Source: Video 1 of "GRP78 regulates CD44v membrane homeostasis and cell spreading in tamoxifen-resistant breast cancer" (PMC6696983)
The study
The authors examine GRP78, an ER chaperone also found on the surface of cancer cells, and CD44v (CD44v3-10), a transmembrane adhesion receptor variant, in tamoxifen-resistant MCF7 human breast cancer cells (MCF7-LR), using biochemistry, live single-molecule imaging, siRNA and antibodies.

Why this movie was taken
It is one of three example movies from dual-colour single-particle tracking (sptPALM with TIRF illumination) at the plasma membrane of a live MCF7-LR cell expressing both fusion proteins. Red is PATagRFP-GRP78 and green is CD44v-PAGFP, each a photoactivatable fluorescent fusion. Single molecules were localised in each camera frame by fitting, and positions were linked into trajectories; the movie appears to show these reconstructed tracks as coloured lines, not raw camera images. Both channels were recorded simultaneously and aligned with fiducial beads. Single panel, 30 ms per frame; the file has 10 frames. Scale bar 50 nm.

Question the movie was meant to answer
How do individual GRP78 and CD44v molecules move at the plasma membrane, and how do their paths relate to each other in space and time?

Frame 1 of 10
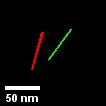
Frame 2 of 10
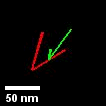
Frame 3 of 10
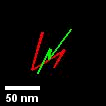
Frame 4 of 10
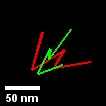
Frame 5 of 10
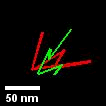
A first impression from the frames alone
The copied CD44v steps are all about 0.6-0.7 of GRP78's length, equally in both directions. Seen in frames: the length ratios of the five matched steps are about 0.73, 0.69, 0.64, 0.61 and 0.58, and the fitted shrink factor is about 0.6 along both image axes, with no consistent rotation. The earlier idea that CD44v is simply better anchored explains shorter steps, but not shorter steps of the same shape. Inference, several options: (1) two labels on one tilting assembly pivoting near the cytoskeleton, with the GRP78 tag further from the pivot; (2) one moving emitter seen in both channels, with a fixed background spot pulling the CD44v fit toward it and shrinking its motion; (3) different spatial scaling when the tracks were drawn. A long variant CD44v ectodomain could provide a lever, but flexible polymer motion should average out within 30 ms, so option 1 needs a slow, stiff or crowded structure. It also depends on the two-frame delay being a clock offset. The ratio may fall across the five steps, which a rigid lever would not predict, although reading error could cause that.

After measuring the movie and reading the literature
Shrunken copy of GRP78 steps is probably coincidence
In one of three movies, five CD44v steps look like a smaller, two-frame-late copy of five GRP78 steps, but neither of the other two pairs shows the delay or a shrunken shared path, so a coincidence between two short, jittery tracks is the best, though unproven, reading.

Single GRP78 and CD44v molecules were followed in the membrane of a live breast cancer cell. In one of three pairs, five CD44v steps repeat five GRP78 steps two frames later at about 0.6 of the length. That is seen: gain 0.61 along both axes, almost no rotation, correlation 0.986. The ratio drifts down beyond my assumed reading error, so 'constant' is doubtful. What causes it is untested.

The needed tests are repetition, delay, scale and position error. Three could be run. Repetition: 0 of 2 other pairs. Delay: Video 3 shares steps clearly and at zero lag (0.48, no circular shift above 0.19); Video 2 is borderline; neither matches at two frames. Scale: once jitter is smoothed, the two molecules cover the same path at gain 0.94-1.00. This argues against a general lever or drawing-scale error, but cannot show what happened in Video 1. CD44v steps are nonetheless shorter in three of three pairs, rms ratio 0.71, 0.59 and 0.59, so a factor near 0.6 is expected whenever a window happens to match. Poorer localisation of the red tag is a possible cause, not shown. In the whole population GRP78 is the slower protein.

Position error is only bounded. Fig 3G draws error circles of about 22-39 nm radius, but the steps are too short for these to be per-axis errors: the caps are 26 nm for GRP78 and 18 nm for CD44v in Video 1. A true copy would look this good in 36% of simulations with 3 nm errors, 11% at 5/4 nm, 0.8% at 8/6 nm and none at 15/12 nm. Comparable published tracking has 20-30 nm. Physical following is therefore unlikely, not excluded.

Two results go against coincidence. Only 52 of 173,280 shuffled track pairs match as well, and none of 11,118 windows from the other pairs or between movies does. Choosing the pattern by eye in three movies softens this without removing it. Video 3's CD44v track also lacks the back-and-forth signature of position error. After step five the copy weakens: the next step is 47 degrees off, though of similar ratio, and line ends are hidden.

The lever idea fits the construct badly, since PAGFP sits at CD44v's C-terminus, cytoplasmic by known topology.

The paper reports correlated diffusion; no gain or delay was found in the passages read. Coincidence remains the best reading, at about 70%, with a data fault in Video 1 next. Raw coordinates from many pairs would decide.

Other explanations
(1) V1-specific data fault (frame index, linking, shared image motion): about 12%. FOR: could give a delay and too-tight match. AGAINST: simple stage motion predicts gain 1 and lag 0. Untestable without raw data.
(2) Real delayed following by a linked partner with small true errors: about 5%. FOR: rarity under shuffling; a check shows it is possible if errors are about 5 nm or less. AGAINST: 0 of 2 other pairs; weak continuation after step 7.
(3) Tilting lever, GRP78 tag further from the pivot: about 3%. FOR: equal gain in x and y. AGAINST: it needs the delay to be a clock offset, but acquisition was simultaneous and V3 peaks at lag 0; PAGFP is at the CD44v C-terminus, cytoplasmic by established topology, so the ectodomain does not carry it as a lever; the ratio drifts. Not tested directly: moving tags or shortening the stalk.
(4) One emitter in both channels with a fixed background pulling the green fit: about 4%. AGAINST: gives no delay, and photon noise is independent per camera. V2/V3 gain near 1 says nothing about background in V1; brightness is unavailable, so it is untested there.
(5) Different drawing scale per colour: about 1%. AGAINST: V2/V3 smoothed gain 0.94-1.00. V1 itself cannot be tested, though Fig 3G redraws the same track with the same look at one scale.
The remaining 5% is anything else.

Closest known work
Nearest: PMC6696983 (source, opened): same three pairs, co-diffusion claimed, no scaled or delayed copy described. PMC10356854 (passages opened): dual-colour tracking, 20-30 nm precision, 32 nm registration error; warns that short tracks make true co-diffusion hard to tell from chance and requires more than 10 frames. Same concern; no amplitude ratio or lag in the passages read. PMC3661486 (passages opened): correlated motion of quantum-dot EGFR pairs; no gain analysis in the passages read. PMC12834970 (passages opened): same group, GRP78-CD44v nanodomains by antibody co-staining in MDA-MB-231 cells; no molecule tracks. PMC13056362, PMC9997658 (listing only): localisation error confuses single tracks. Left as new: nothing established, only an unrepeated five-step match.

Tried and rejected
My first draft treated Fig 3G's circles as per-axis errors that exclude a true copy; a check shows they exceed what the step lengths allow, so I now rely on a range of errors. The a check simulation also forced true motion to a 5 nm floor at its two largest error settings, so a check replaces it. A clock offset common to all movies is rejected by V3's lag-0 peak (0.48, every circular shift at most 0.19); V2 is borderline (0.26, one of 49 shifts reaches 0.27). V3 is also the positive control that the measurement finds shared steps. Tracing limits: hidden line ends in V1 steps 8-10; the V3 red track was first started at the wrong end and redone; V2 steps with unexplained pixels were dropped from the step statistics but not from the smoothed gains in a check. Only the first 57-58 of 81 V3 steps were traced.

